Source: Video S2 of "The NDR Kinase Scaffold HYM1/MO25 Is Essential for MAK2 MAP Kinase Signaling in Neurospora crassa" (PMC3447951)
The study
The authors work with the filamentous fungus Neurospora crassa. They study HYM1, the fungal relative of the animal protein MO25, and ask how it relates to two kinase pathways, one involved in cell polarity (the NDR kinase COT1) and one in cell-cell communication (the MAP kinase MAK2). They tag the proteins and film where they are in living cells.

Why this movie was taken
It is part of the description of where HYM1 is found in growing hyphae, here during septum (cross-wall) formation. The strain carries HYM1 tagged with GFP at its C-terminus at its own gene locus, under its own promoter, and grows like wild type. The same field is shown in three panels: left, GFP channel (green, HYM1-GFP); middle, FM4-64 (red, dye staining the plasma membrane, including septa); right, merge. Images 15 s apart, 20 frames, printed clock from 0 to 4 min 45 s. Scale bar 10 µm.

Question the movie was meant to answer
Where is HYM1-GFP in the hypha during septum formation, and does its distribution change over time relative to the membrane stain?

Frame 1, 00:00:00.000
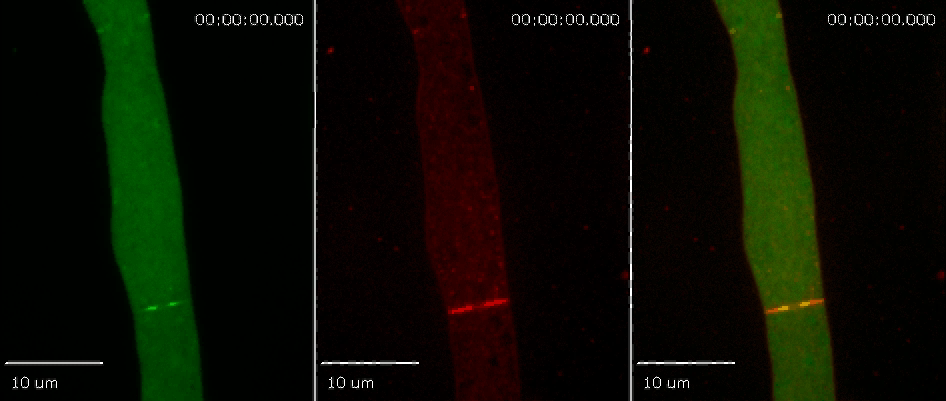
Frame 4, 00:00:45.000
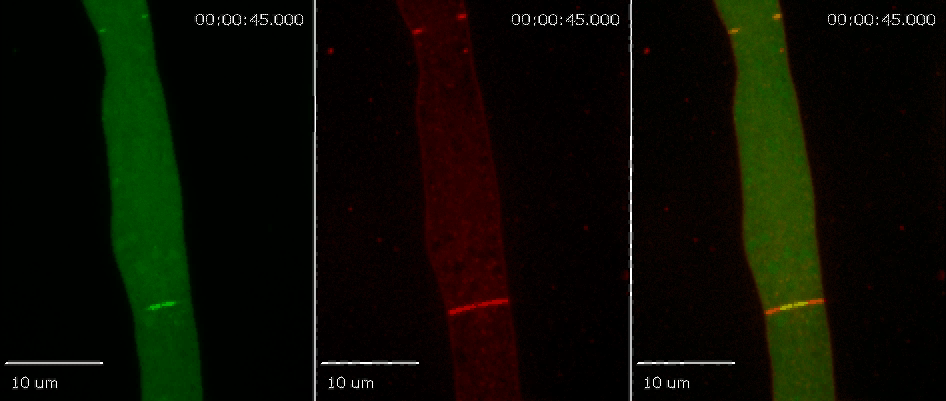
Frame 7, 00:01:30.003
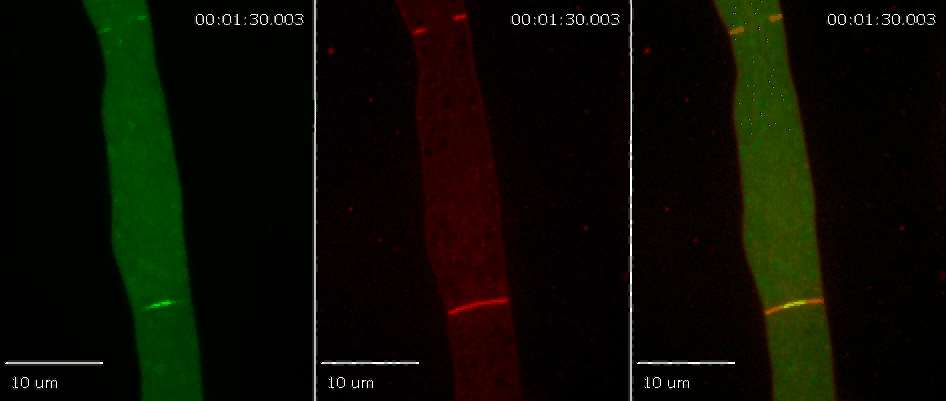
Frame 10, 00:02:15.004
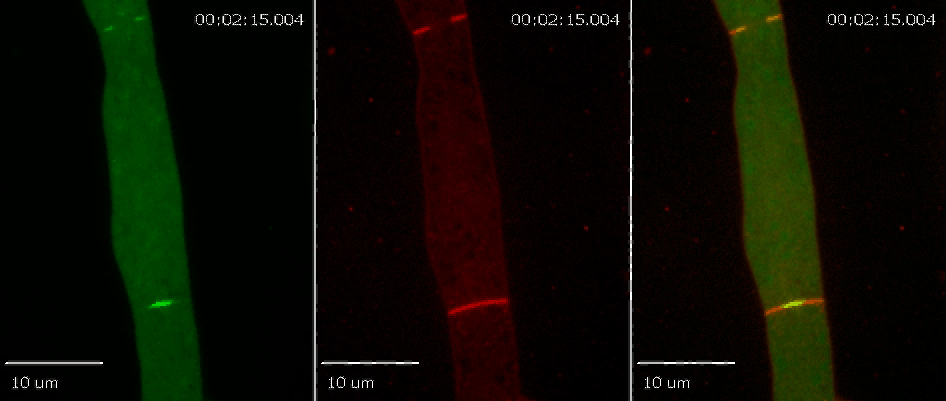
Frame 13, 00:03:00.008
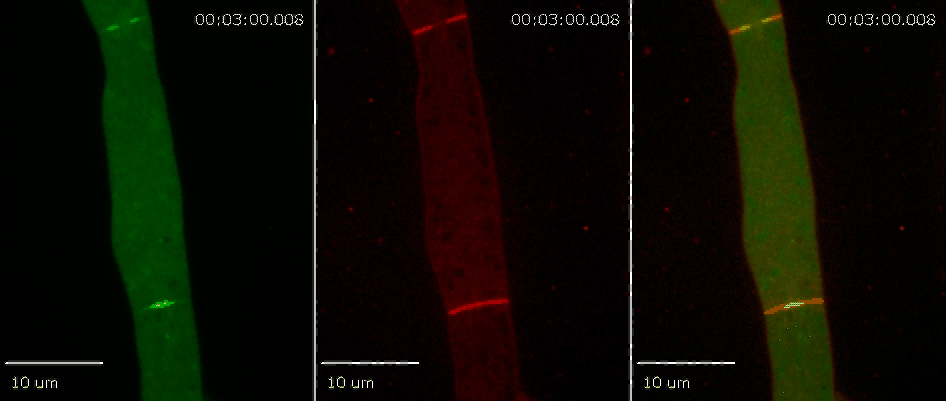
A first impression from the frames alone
HYM1 is at the cortex in the earliest ingrowth seen, and may be loaded early then concentrated by constriction. Frames: paired cortical spots carry both HYM1 and FM4-64 at 0:00. HYM1 stays roughly level to about 1:15 while septal FM4-64 rises strongly, then HYM1 brightens as the gap narrows. Inference: a circumferential ring of fixed content brightens in an optical section as it shrinks, so much of the rise may need no new recruitment. Established: COT1 has been reported about 40 s after constriction starts (PMC3998894), so HYM1 could arrive before the kinase it is thought to serve. The start of the upper site was not filmed, so the order remains open.

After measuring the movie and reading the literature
HYM1 may keep joining the closing ring
In one Neurospora hypha, the scaffold protein HYM1 already marks the rim of a new cross-wall in the first frame filmed, and at that one cross-wall it brightens somewhat more than ring shrinkage alone would explain.

A hypha builds a cross-wall by closing a ring from the cell edge to the centre. The question was whether the scaffold protein HYM1 is loaded onto that ring early and then merely squeezed into a smaller circle, and whether it precedes its kinase COT1. The decisive tests (z-stacks, FRAP, frames before ingrowth, more HYM1 septa) cannot be run on these files. The evidence is one early septum and one late one in a single hypha.

The image reading largely holds. At the early septum HYM1 is at the cortex in the first frame, about 4 sd above the same measurement on septum-free lines, and both spots follow the FM4-64 edge inward. Over the first 45 s HYM1 is level while septal membrane stain nearly quadruples and lateral-wall stain does not change. HYM1 may start rising at about 1:00.

Pure early loading fits less well. The section signal brightens 3.4-fold while the ring, by GFP peak separation, shrinks about 1.9-fold. Weighting by distance from the centre estimates whole-ring content; this rises 1.88-fold, or 1.54-fold without bleach correction. The rise is present in both halves of the septum, over four time windows and three display gammas, and a simulated ring of fixed content never gives more than 1.03. About half of the brightening is therefore geometry, and some of the rest is probably addition of HYM1.

Three results weigh against this. The late septum doubles in brightness, but its ring is also closing, and its content estimate rises only about 1.1-1.2-fold. At the early septum the estimate falls again after frame 14; a thick optical section would do this, but so would loss. MAK2, measured the same way at one septum, shows no rise (0.84-1.02), so fixed content is a real behaviour here. The images were deconvolved, which may dim faint early signal. Mechanism is untested.

The order relative to COT1 cannot be read. COT1 is reported 39 +/- 13 s after invagination, while frame 1 here extrapolates to about 15-67 s after it. COT1 in Video S1 is lost in bright cytoplasm.

The source paper states that HYM1 forms cortical rings that constrict but does not quantify them in the passages read. The nearest known result is the fission yeast MO25 protein, which also gathers into a ring. Worm embryo work has tested retention against addition of ring parts. What remains new is small: an estimate of HYM1 gain, and a possible HYM1-MAK2 difference, each from one septum.

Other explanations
1. Fixed content, only concentrated. For: MAK2 shows no growth (0.84-0.97 over the same windows; 1.02 +/- 0.09) while its gap narrows 2.5x; the late HYM1 septum is only about 1.1-1.2x. Against: 1.60-1.88 (raw 1.40-1.54) in the early HYM1 septum; simulated fixed content does not exceed 1.03. About 25 %; would need non-linear suppression of faint early signal by deconvolution, or a non-uniform ring.

2. HYM1 follows membrane area. For: in a linear fit the intercept is 256 (95 % interval -583 to 564), so proportionality is not formally excluded. Against: weighted FM4-64 rises 3.1x over frames 1-4 with HYM1 flat, and HYM1 stays mainly at the rim. About 10 %.

3. Bleach-correction artefact alone. Against: raw values also exceed 1 in every variant tested. About 5 %.

4. HYM1 before COT1: not testable. Ingrowth start extrapolates to about 15 s (stain) or 30-67 s (gap) before frame 1, so frame 1 overlaps COT1's +39 +/- 13 s. COT1 in Video S1 is within noise through frame 7, but bright cytoplasm and about 15-fold higher expression would delay detection. About 25 % that HYM1 is truly first.

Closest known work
Nearest: PMC12803953 (opened, passages): the fission yeast MO25 protein Pmo25 appears as a diffuse band, then a ring, several minutes after Sid2, then spreads to a washer and disc. Same family and ring stage; differs in that HYM1 stays mainly at the rim and the kinase compared is Sid2.

PMC3447951 (source, opened): states the cortical HYM1 ring and its constriction; no kinetics in passages read.

PMC3998894 (opened, passages): COT-1 at 0:39 +/- 0:13 min after invagination (n = 15); DBF-2 and MST-1 nearly 3 min before. The reader's citation is correct; no HYM1 timing in passages read.

PMC4011870 (opened, passages): contractile ring assembled 2 min before constriction and staying at the advancing edge.

PMC6063732 (opened, passages): worm ring myosin and anillin rise per unit length; retention (1/R) tested against addition, favouring addition with disassembly. Same logic, other proteins and organism.

PMC4238974, PMC4239118 (HAM-5): search hits only, not opened.

Left as new: an estimate, from one septum, that Neurospora HYM1 rises more than ring shrinkage predicts, and that MAK2 at one septum does not.

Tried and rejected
Late septum as independent proof of recruitment: withdrawn, because its HYM1 peaks close in at the same time and the weighted estimate rises only about 1.1-1.2x. First late-septum trace misplaced, redone. First script failed. HYM1-versus-COT1 order across Videos S1 and S2: rejected, COT1 too noisy and start not filmed. MEK2, NRC1, COT1 content ratios 2.5-3.0 with errors 1.4-1.8: unusable. Dye loading as cause of the red rise: lateral wall flat in frames 1-6. Wall-edge bias, section thickness, focus drift, display gamma, mask width and window choice: none removes the rise.

